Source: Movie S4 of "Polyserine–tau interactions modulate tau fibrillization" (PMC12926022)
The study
The authors examine whether polyserine domains, found in the nuclear speckle proteins SRRM2 and PNN, interact with tau and affect its aggregation, using cultured cells and purified proteins.

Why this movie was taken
It follows added tau seeds in live cells that have SRRM2-positive cytoplasmic speckles (assemblies outside the nucleus). The cells are HEK293T tau biosensor cells, which express the tau repeat domain with the P301S mutation, fused to CFP or YFP (green, both soluble and aggregated tau). Magenta is SRRM2-Halo labelled with a Janelia Fluor dye; SRRM2 is normally in nuclear speckles. White is fluorescently labelled tau seeds, made by sonicating fibres of recombinant tau and transfected into the cells to induce aggregation. Blue is Hoechst (nuclei). Single merged panel, confluent and empty areas both possible. One image every 10 min for 16 h, starting immediately after seed transfection; no clock is printed. Scale bar 10 µm. The first and last frames look very different, and the reason is not stated.

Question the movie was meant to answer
Where do the tau seeds go over time, and where and when does aggregated biosensor tau appear relative to the seeds and to SRRM2?

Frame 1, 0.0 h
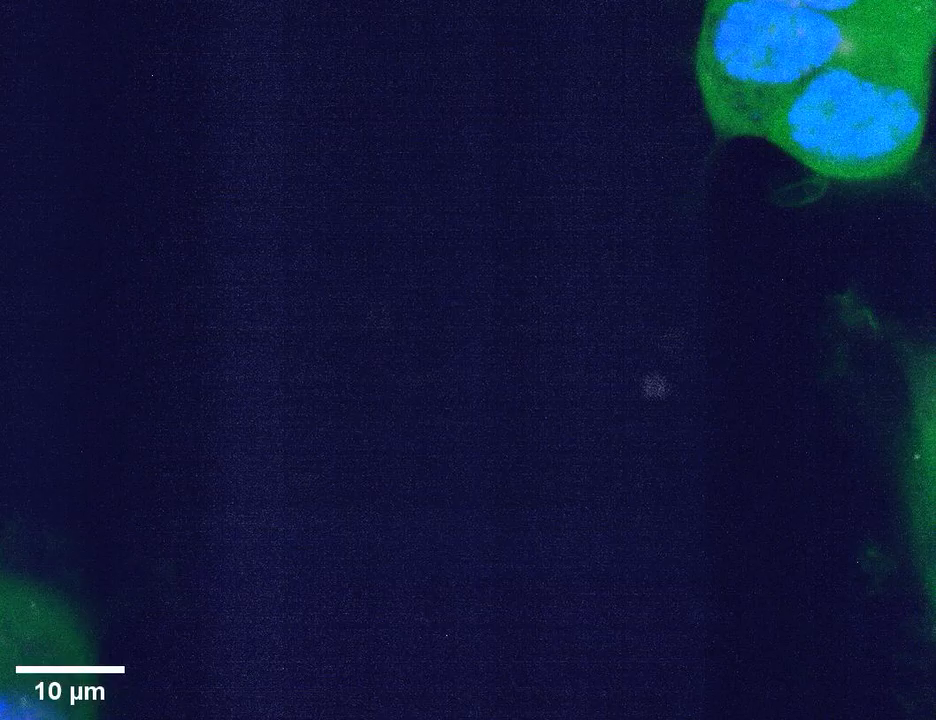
These HEK293T cells make a tau repeat domain carrying P301S, a mutation that favours aggregation, fused to a fluorescent protein. On its own the biosensor normally stays soluble; a fibrillar seed that reaches the cytosol can template it into the same amyloid fold, concentrating a dispersed pool into bright inclusions. SRRM2, an RNA-splicing scaffold with polyserine stretches, normally sits in nuclear speckles but can also form cytoplasmic assemblies. The experiment asks whether seeds travel to such assemblies and whether tau converts there.

At this moment, just after transfection, conversion has not visibly begun. Biosensor tau fills the cytoplasm of the cell cluster smoothly, with no bright inclusions, as expected for soluble protein, and is weaker over the Hoechst-stained nuclei. Thin, tau-containing loops and wisps at cell margins are probably membrane protrusions. The cells are sparse, leaving bare substrate between them.

Seeds are scarcely detectable inside cells. A faint, blurred pale spot lies in the cell-free gap, perhaps a seed–lipid complex still out of focus and settling. A small pale patch beside the nuclei in the cluster could be a cytoplasmic SRRM2 assembly or seed material; the merge cannot separate these. Distinct nuclear SRRM2 speckles are not evident beneath the strong Hoechst signal.

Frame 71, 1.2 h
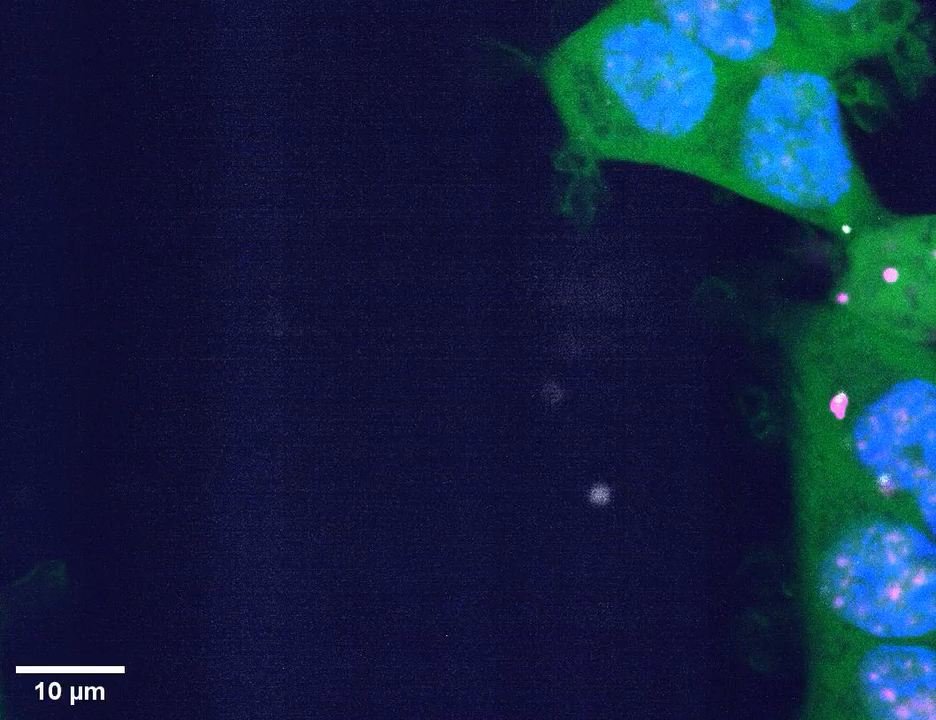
Labelled seed now appears to be associated with cytoplasmic SRRM2 in at least one cell, before any obvious spread of aggregation. As the right-hand cells came into view, an irregular SRRM2 assembly beside a nucleus carried a white focus by 0.4 h and kept it through 1.2 h, while neighbouring SRRM2 bodies stayed rounder and mostly seed-free. Persistence favours binding over chance passage, though green biosensor overlapping SRRM2 would also look white, so early local conversion is possible. The surrounding biosensor remains smooth and undepleted.

Another bright seed particle sits where two cells meet. In the gap, one particle arrived at 0.8 h and has stayed fixed relative to its fainter neighbour since 1.0 h, probably stuck to the substrate. Cells and substrate particles shift together, so most of the apparent migration is stage drift, but the clusters did form a new contact. Nuclear SRRM2 speckles are now clear, so their earlier absence probably reflected focus.

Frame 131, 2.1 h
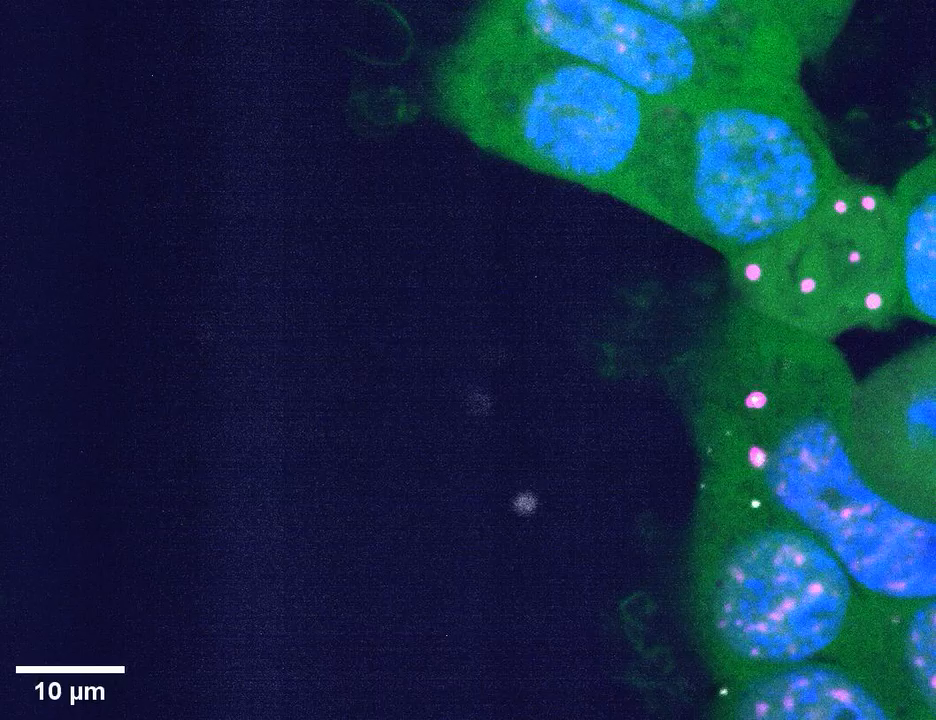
Seed is now probably held at two SRRM2 assemblies in the same cell, while the biosensor tau around them stays soluble. The second assembly, blurred against the nucleus at 1.2 h, came into focus at 1.3 h already carrying a white focus. On the first body the two kinds of contact differ. At 1.3–1.5 h a second seed sat against its outside while a white focus stayed within its outline; by 1.6 h the outer seed had gone and the body was compact, with the inner focus still in place through 2.1 h. So an outside contact can be brief while seed within the SRRM2 outline is held. A seed particle free of SRRM2 appears nearby at 1.6 h and remains at 2.1 h, so not all seed is captured; whether it is the one that left the first body is unclear.

The neighbouring cell, with no nucleus in this plane, holds several round, mostly seed-free SRRM2 bodies, so seed is not needed to form them. The biosensor shows no inclusions or depletion, although a thin converted coat on the seeds would be hidden in this merge.

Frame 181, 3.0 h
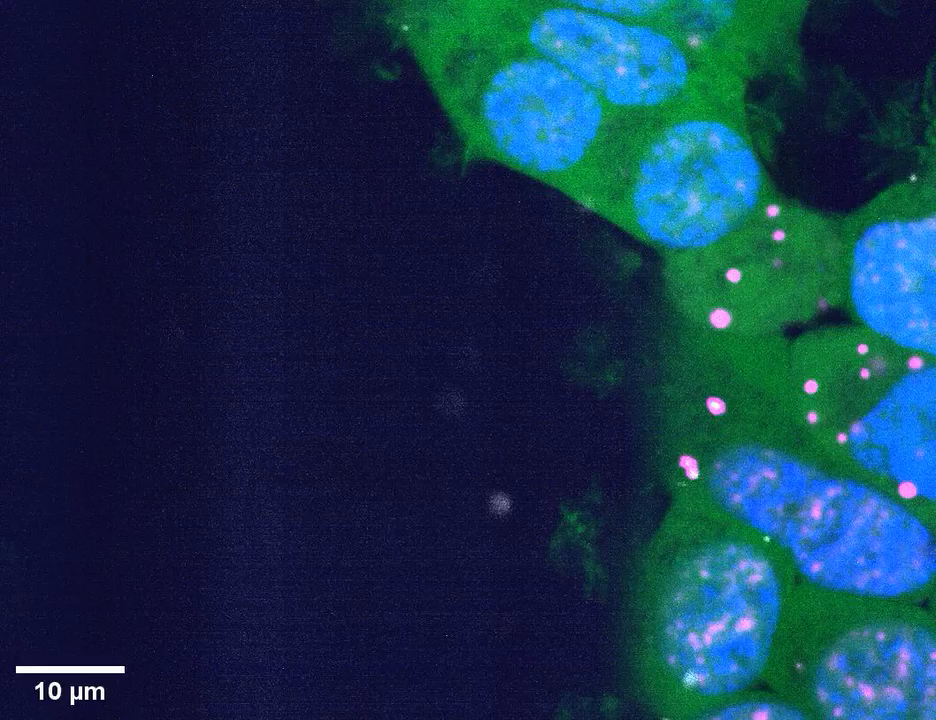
Seed stays attached to the same two SRRM2 assemblies for another hour, still without detectable conversion of the wider biosensor pool, which remains smooth and undepleted. Both seeded bodies are lobed or elongated and keep changing shape. Their white foci shift between edge and interior: at 3.0 h one lies inside an SRRM2 rim, the other at one end. Seed-free bodies next door stay round, so bound fibril may be deforming condensates that otherwise round up. The second body's seed vanished at 2.4–2.6 h only as the body blurred, so that was probably focus. Free seed near the first body at 2.4 h was not clearly captured.

In the neighbouring cell, two SRRM2 bodies touched at 2.7 h and separated by 2.8 h, so contact need not cause fusion. Another cell now shows many cytoplasmic SRRM2 bodies around a nucleus with few speckles. Speckle proteins form such bodies during mitosis, so it may have recently divided, though no division was seen.

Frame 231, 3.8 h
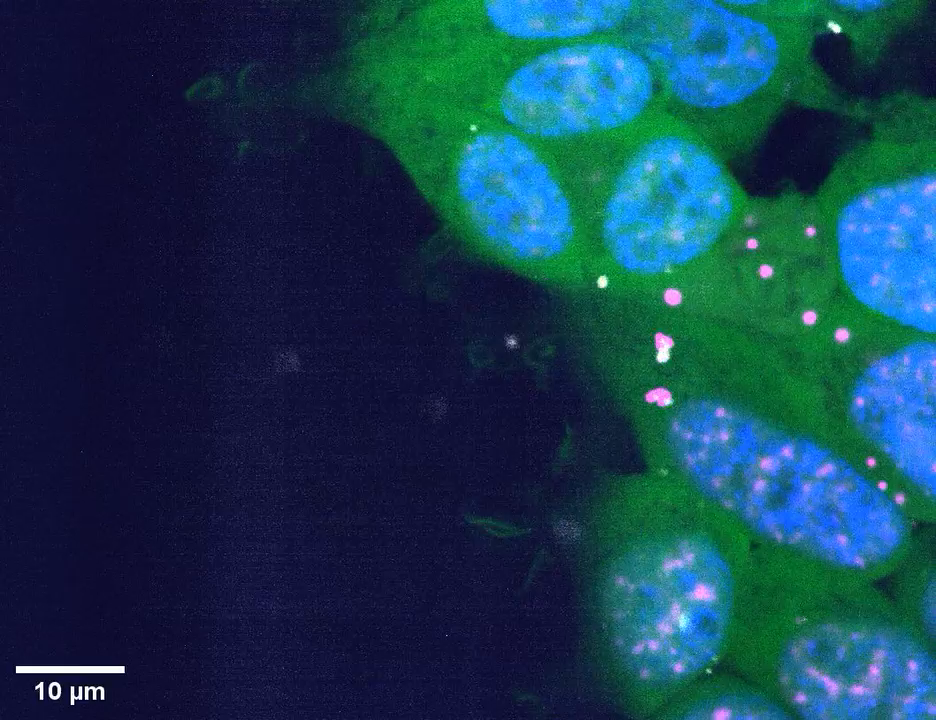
A seed particle has come in from the cell margin and docked on the first SRRM2 assembly, the clearest capture so far. It was outside the cell at 3.2 h, about 9 µm from the assembly, at the edge by 3.4 h, some 3 µm away at 3.5 h and touching at 3.7 h. Seed moved inward while the assembly moved outward with the spreading cell, so crowding at the advancing edge may have aided the encounter; directed transport is not shown. The pair then reoriented by 3.8 h but stayed in contact, which suggests adhesion. If the seed is truly bound, it must have reached the cytosol, probably by escaping its lipid carrier or endosome, though resolution cannot exclude a vesicle pressed alongside.

The assembly already carried seed, whereas a round body nearby remains seed-free, so bound fibril might promote further capture. Biosensor tau remains diffuse, with no clear inclusions.

The cell with many cytoplasmic SRRM2 bodies is now losing them while SRRM2 haze and small speckles build up in its nucleus. That is what re-import after mitosis would look like, and it strengthens the idea that this cell had recently divided.

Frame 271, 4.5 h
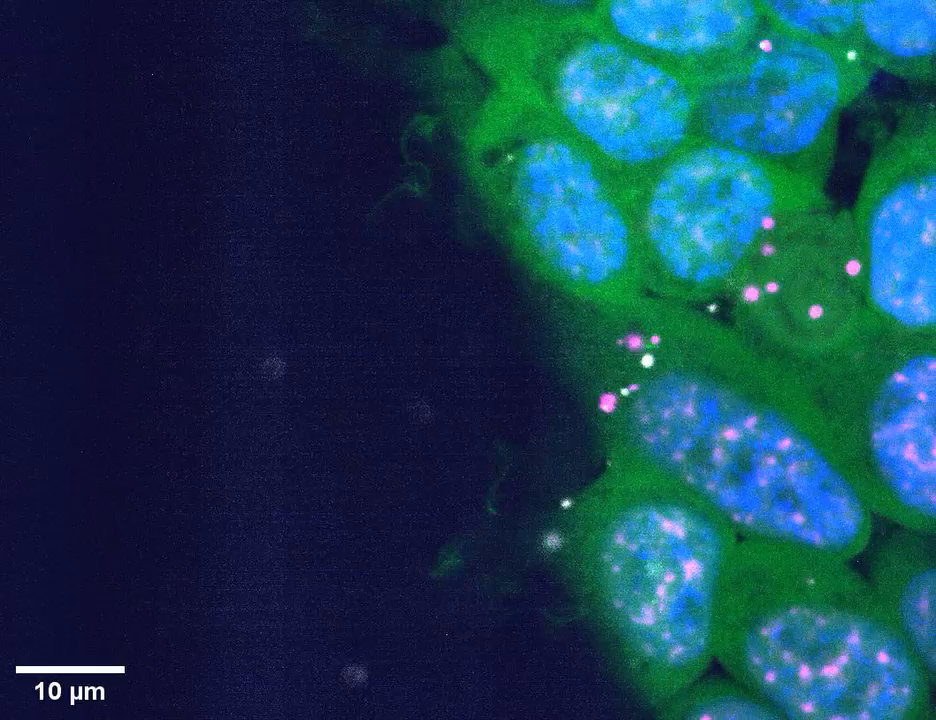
The association between seed and SRRM2 is proving partly reversible: the recently docked seed has come off the first assembly, and the second has lost most of its visible seed, while the assemblies themselves changed form. The docked seed still touched the first body at 4.0 h but lay about 3 µm away at 4.1 h, and it remains separate. This weakens my earlier inference of firm adhesion and leaves open a vesicle-held seed that was only pressed against the body. A smaller pale focus was still on the first body at 4.1 h, so its original seed may have stayed; the body then blurred and its fate cannot be read. Small SRRM2 bodies appear beside this assembly from 4.1 h and flank it by 4.5 h. It may be shedding material, though they could also have risen into focus. Near the second assembly, a seed now touches a small SRRM2 body instead of the main one.

The probable post-mitotic cell has now lost nearly all its cytoplasmic SRRM2 bodies, and its nucleus has gained distinct speckles, so this population is transient, unlike the lasting round bodies next door.

Biosensor tau stays diffuse. A tiny biosensor-bright streak beside one small SRRM2 body at 4.5 h could be early local conversion, but one frame cannot establish that.

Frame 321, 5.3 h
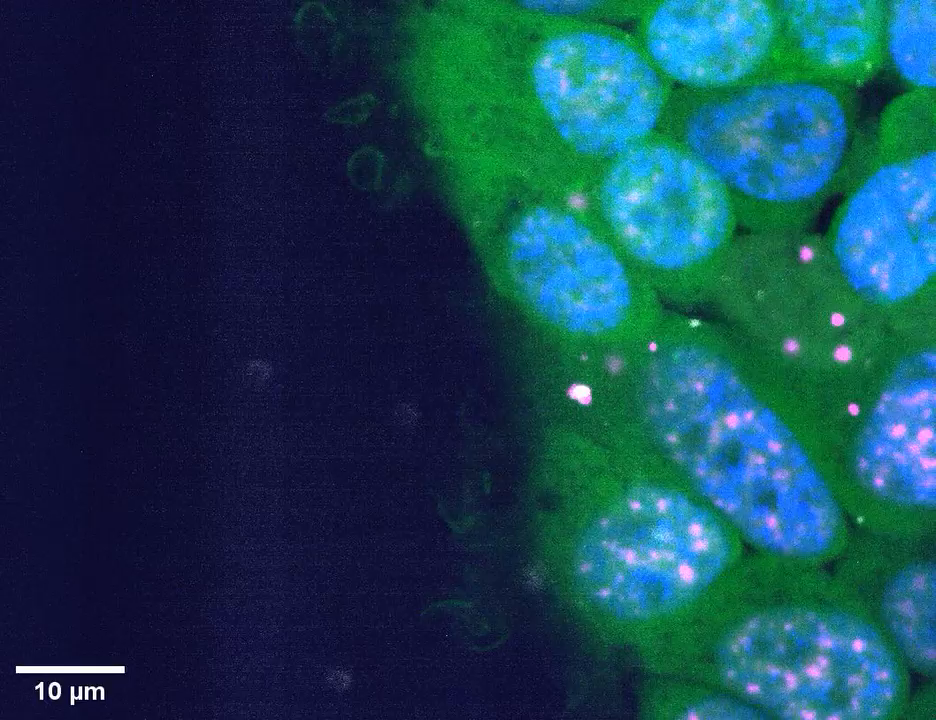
The seed released from the first SRRM2 assembly has now apparently been captured by the second, so losing one contact did not stop it re-associating with SRRM2. It lay about 5 µm from the second assembly at 4.5 h, drew close to the smaller nearby seed by 5.0 h, bordered the assembly at 5.1 h, and at 5.3 h a single large white focus sits on that body. The two seeds probably clustered before docking, either by sticking together or by sharing a vesicle. The second assembly had become lobed by 4.9 h, before this contact, so the newly arriving seed did not cause that shape. The first assembly has blurred, consistent with lying out of focus.

Next door, the round SRRM2 bodies remain largely seed-free, probably because little seed has entered that cell. Biosensor tau stays diffuse, and the 4.5 h streak has not grown into an inclusion. The brighter white focus could include newly converted biosensor, but overlapping seed and SRRM2 explain it equally well.

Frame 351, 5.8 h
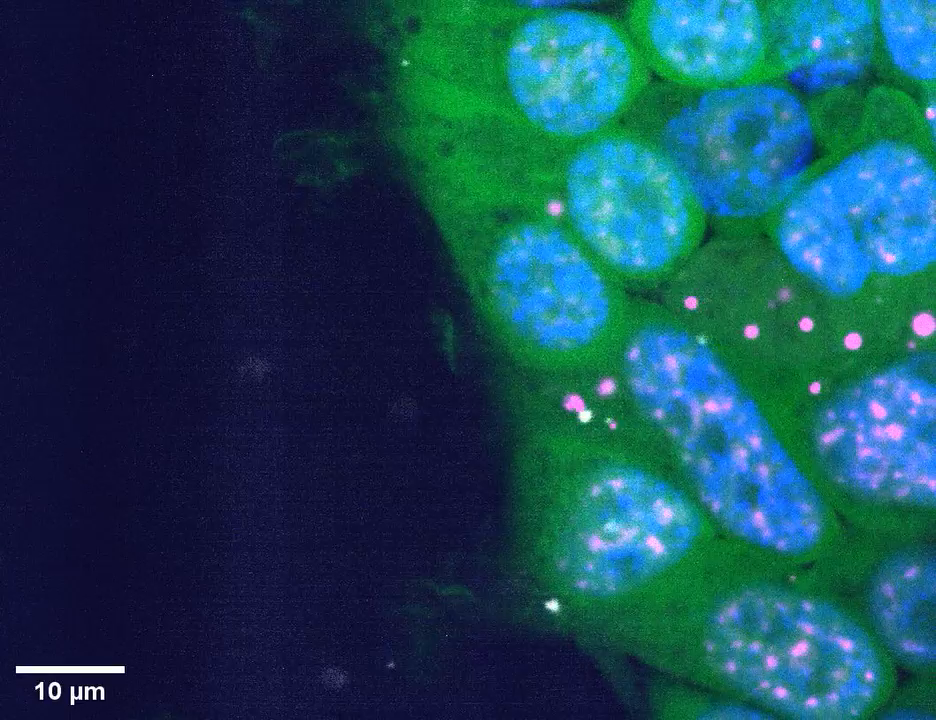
The seed cluster has shifted to the edge of the second SRRM2 assembly, so this contact again looks like movable surface attachment rather than stable engulfment. The large seed still overlapped the body at 5.4–5.5 h, but by 5.6 h it lay alongside, and at 5.8 h it only adjoins the body. A smaller seed with a tiny SRRM2 body sits a few micrometres away from 5.6 h. The cluster may have split and taken SRRM2 with it, or this pair may have come into focus. The first assembly has partly sharpened again, which supports defocus as the reason it blurred. It shows no white focus in this plane, but it is still soft-edged, so a small seed on it could be missed.

The neighbouring cell's SRRM2 bodies remain round and seed-free, and one keeps its distance from a seed particle near that cell's edge, so proximity alone does not ensure capture. Seed at the lower cell's margin has come into focus but stays peripheral.

A round, biosensor-free space about 3 µm wide, perhaps a vacuole or an intercellular gap, appeared at 5.4 h, shrank, and was gone by 5.8 h. Biosensor tau remains diffuse; any conversion confined to seed surfaces would be hidden.

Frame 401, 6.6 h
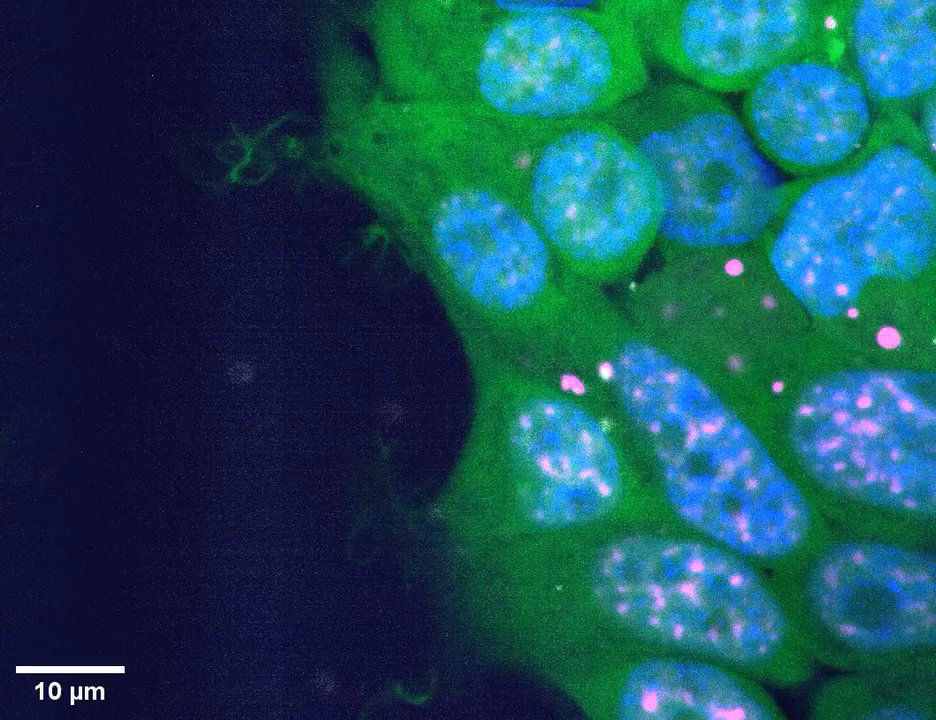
Aggregated biosensor tau is now visible beside SRRM2 in two cells, while most of the pool stays soluble. In an upper cell, an inclusion enters from the edge of the field at 5.9 h and is about 2 µm across through 6.6 h, touching or lying next to an SRRM2 body. It came into view already formed, as the cells shifted, so its birth was not recorded.

In the tracked cell, a tiny biosensor focus lies against the first SRRM2 assembly at 5.9 h and again, brighter and about 1 µm wide, at 6.4–6.5 h. This is the body that carried seed from the first hours, so a fibril retained on it is a natural source. Between and after, at 6.3 and 6.6 h, the body near the elongated nucleus instead carries a white focus, probably biosensor overlapping SRRM2, although seed would look the same. Its return suggests local templating.

The large seed had already left the other SRRM2 body by 5.9 h, and a fainter, blurred particle remains nearby. That body fused or compacted into a rod with no visible seed or aggregate, so a visible but brief seed contact did not convert tau there. The lower marginal seed now lies within the spreading cell's outline, though uptake is unproven.

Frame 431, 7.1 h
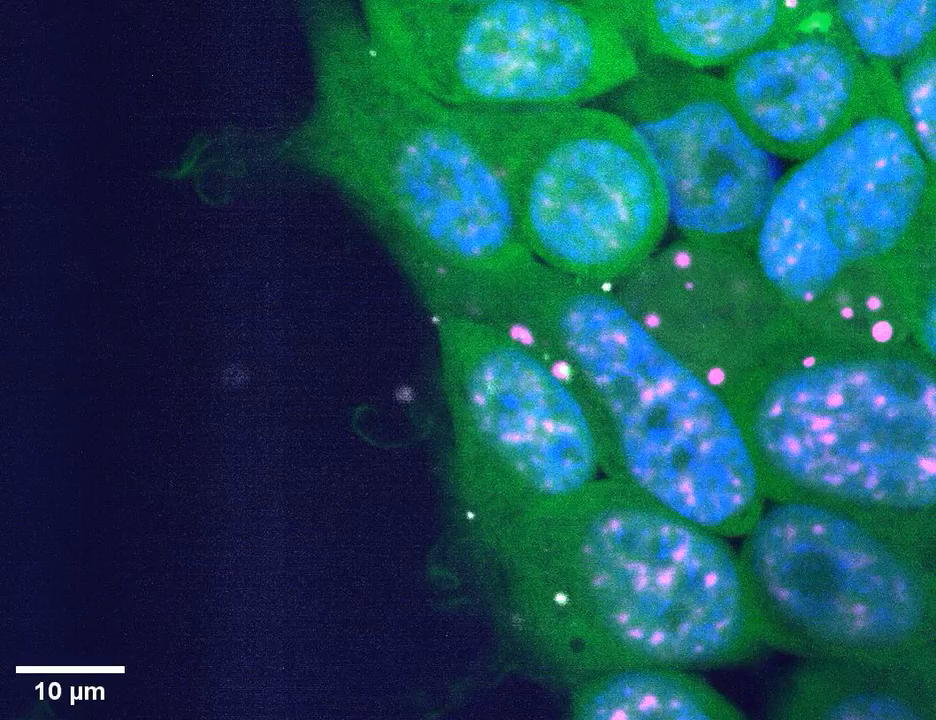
Tau conversion at an SRRM2 assembly is now better supported. On the tracked body nearer the elongated nucleus, the white focus is large at 6.8 h. By 6.9 h it resolves into a white focus at one end of the SRRM2, with a biosensor-bright cap about 1 µm long alongside. A cap outside the SRRM2 signal cannot be explained by overlap alone, so this is probably aggregated biosensor growing outward from an assembly-bound seed. At 7.1 h the cap is again mostly hidden behind the white focus, probably through rotation or a focus change. The rod-shaped SRRM2 body beside it shows no biosensor accumulation, so SRRM2 alone is not sufficient here.

The upper cell's inclusion has become broader and more irregular, now about 3 µm, with a pale focus still nearby. Growth is likely, though focus may contribute. The surrounding soluble pool is not visibly depleted.

Next door, the SRRM2 bodies stay round and aggregate-free. A seed beside the elongated nucleus at 6.8 h did not visibly dock before disappearing, while marginal seeds remain without inclusions.

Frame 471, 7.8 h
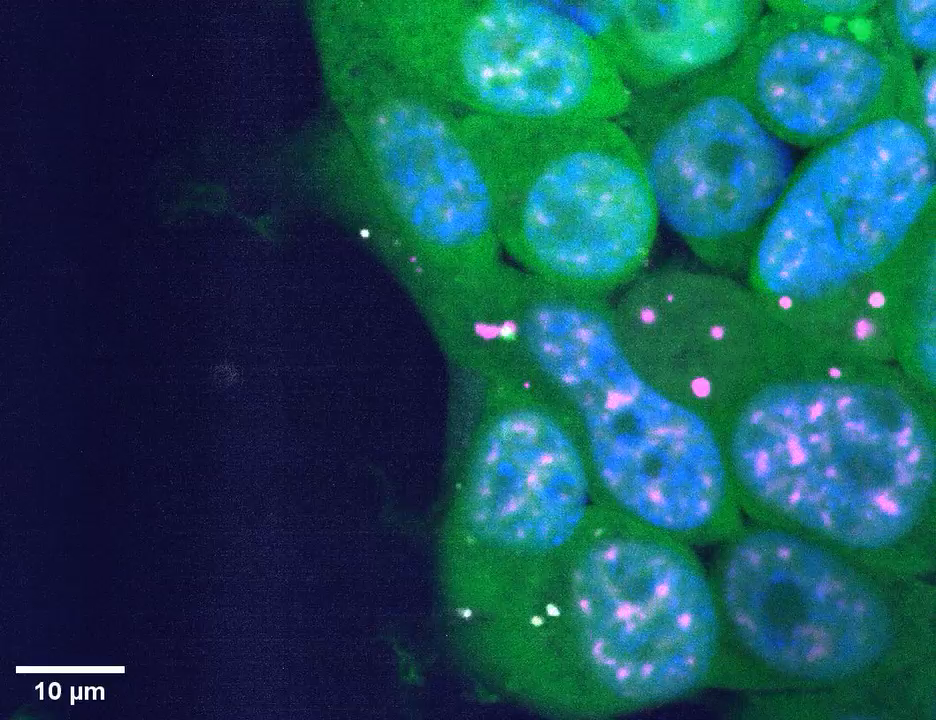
The two tracked SRRM2 assemblies have come together, with aggregated tau confined to one end. They were about 5 µm apart at 7.1 h, touching by 7.4 h, and form one elongated, lobed structure by 7.6–7.8 h. The biosensor-bright cap shows again from 7.4 h and persists beside the white focus through 7.8 h, strengthening the case for local conversion. The joined body has not rounded up, so this may be adhesion or incomplete fusion, perhaps because bound fibrils or a gel-like interior slow relaxation. Biosensor has not visibly spread along the SRRM2, as expected if growth starts at the seed.

The upper cell's inclusion had a small white core at 7.3–7.4 h, which suggests that it grew around seed or SRRM2. It is now two or three bright lobes, and from 7.6 h a few separate biosensor puncta lie along the nearby nucleus. Fragmentation or shed fibrils would produce such secondary sites, though more material entering focus may contribute.

In the lower cell, two seed particles lie side by side from 7.6 h without SRRM2 or an evident inclusion. They may still be enclosed in vesicles, hidden from soluble tau. The neighbouring cell's SRRM2 bodies remain round and aggregate-free.

